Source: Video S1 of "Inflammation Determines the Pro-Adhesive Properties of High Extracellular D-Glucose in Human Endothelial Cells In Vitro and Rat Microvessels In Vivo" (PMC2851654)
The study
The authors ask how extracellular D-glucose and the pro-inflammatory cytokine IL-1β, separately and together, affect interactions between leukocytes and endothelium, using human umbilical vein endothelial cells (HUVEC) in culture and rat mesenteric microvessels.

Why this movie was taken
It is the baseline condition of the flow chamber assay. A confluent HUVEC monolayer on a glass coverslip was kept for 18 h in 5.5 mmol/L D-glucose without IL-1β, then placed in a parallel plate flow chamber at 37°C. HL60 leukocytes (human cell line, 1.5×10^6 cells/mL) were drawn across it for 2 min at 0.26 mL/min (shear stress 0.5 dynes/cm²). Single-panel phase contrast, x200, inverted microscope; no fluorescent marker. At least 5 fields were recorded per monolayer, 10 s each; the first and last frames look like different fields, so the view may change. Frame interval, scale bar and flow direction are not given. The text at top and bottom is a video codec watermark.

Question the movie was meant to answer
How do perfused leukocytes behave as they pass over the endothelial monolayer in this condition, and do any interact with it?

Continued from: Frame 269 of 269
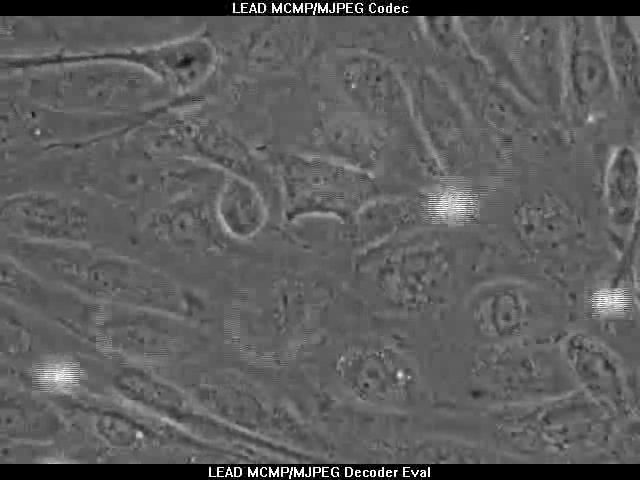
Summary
The movie models a vessel wall at rest: a HUVEC monolayer kept in normal glucose faces HL60 leukocytes carried by gentle laminar flow. Capture would require endothelial selectins to slow the cells, then ligands for activated leukocyte integrins to hold them. The first area is moving in frame 1 but still by frame 35. Leukocytes then cross in nearly straight, parallel paths, the field almost clears (frame 103), new waves arrive (frames 137–187), and it almost clears again (frame 205). The stage shifts around frame 239, and a second area shows the same free passage through frame 269. Shared double steps every five frames mean about one video frame in six is missing, so at an assumed 30 frames per second the movie spans about 10–11 s. Compact cells move about 0.4–1.1 apparent diameters per ordinary frame, while ghostly cells, probably higher in the stream, go several times faster. HUVEC show no visible response, which fits sparse adhesion molecules, though none were measured.

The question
In the fields shown, perfused HL60 cells pass freely over unstimulated endothelium, with no visible sustained rolling, arrest or spreading. The movie answers this clearly for firm adhesion: nothing accumulates between frame 35 and the stage move, the field nearly clears at frames 103 and 205, and the second area holds no attached cell at frame 269. The companion movie of IL-1β-treated HUVEC in the same glucose shows that the assay can detect interaction: there some HL60 cells roll at only 0.02–0.04 diameters per frame and one stays fixed, whereas the slowest cell here is more than ten times faster. The answer is only partial for weak interaction. Single cells followed across most of the field (frames 137–157, 187–205 and 254–269) never pause, but contacts shorter than a frame could be missed, and speeds lack calibration. Stage motion also limits frames 1 and 239. Two areas over a few seconds cannot measure how glucose or IL-1β changes this baseline.

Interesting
1. The slowest leukocytes travel at roughly 150–200 µm/s. Theory for a free 12 µm sphere at this shear puts this range within tens of nanometres of the wall or less, so brief microvillus or glycocalyx contacts are possible. One slow cell speeds up by about a third on its own between frames 137 and 157, as if lifted or released. Confidence is low, because scale and frame rate are assumed. Calibrated high-speed imaging with selectin-blocking antibodies or EDTA would test it.

2. During the stage move (frames 233–236) a mottled, rounded object as wide as an HL60 cell travels exactly with the sheet, while all bright leukocytes slide past it. It is dimmer than they are and probably a granular HUVEC region, but it is the one candidate for an attached cell. Confidence is low; a stationary view of that area, or a leukocyte label such as CD45, would decide.

3. HUVEC differ: some carry dense perinuclear or bright granules, one has a bar-shaped nucleolus-like body in an outlined nucleus (frames 165 and 182), and the second area has looped, bright-rimmed borders (frame 269). The difference is clear, but its meaning is not. Granules may be lysosomes or lipid, and rims may be overlapping edges. LAMP1, lipid, DNA and VE-cadherin staining, matched to local adhesion after IL-1β, would test whether this matters.

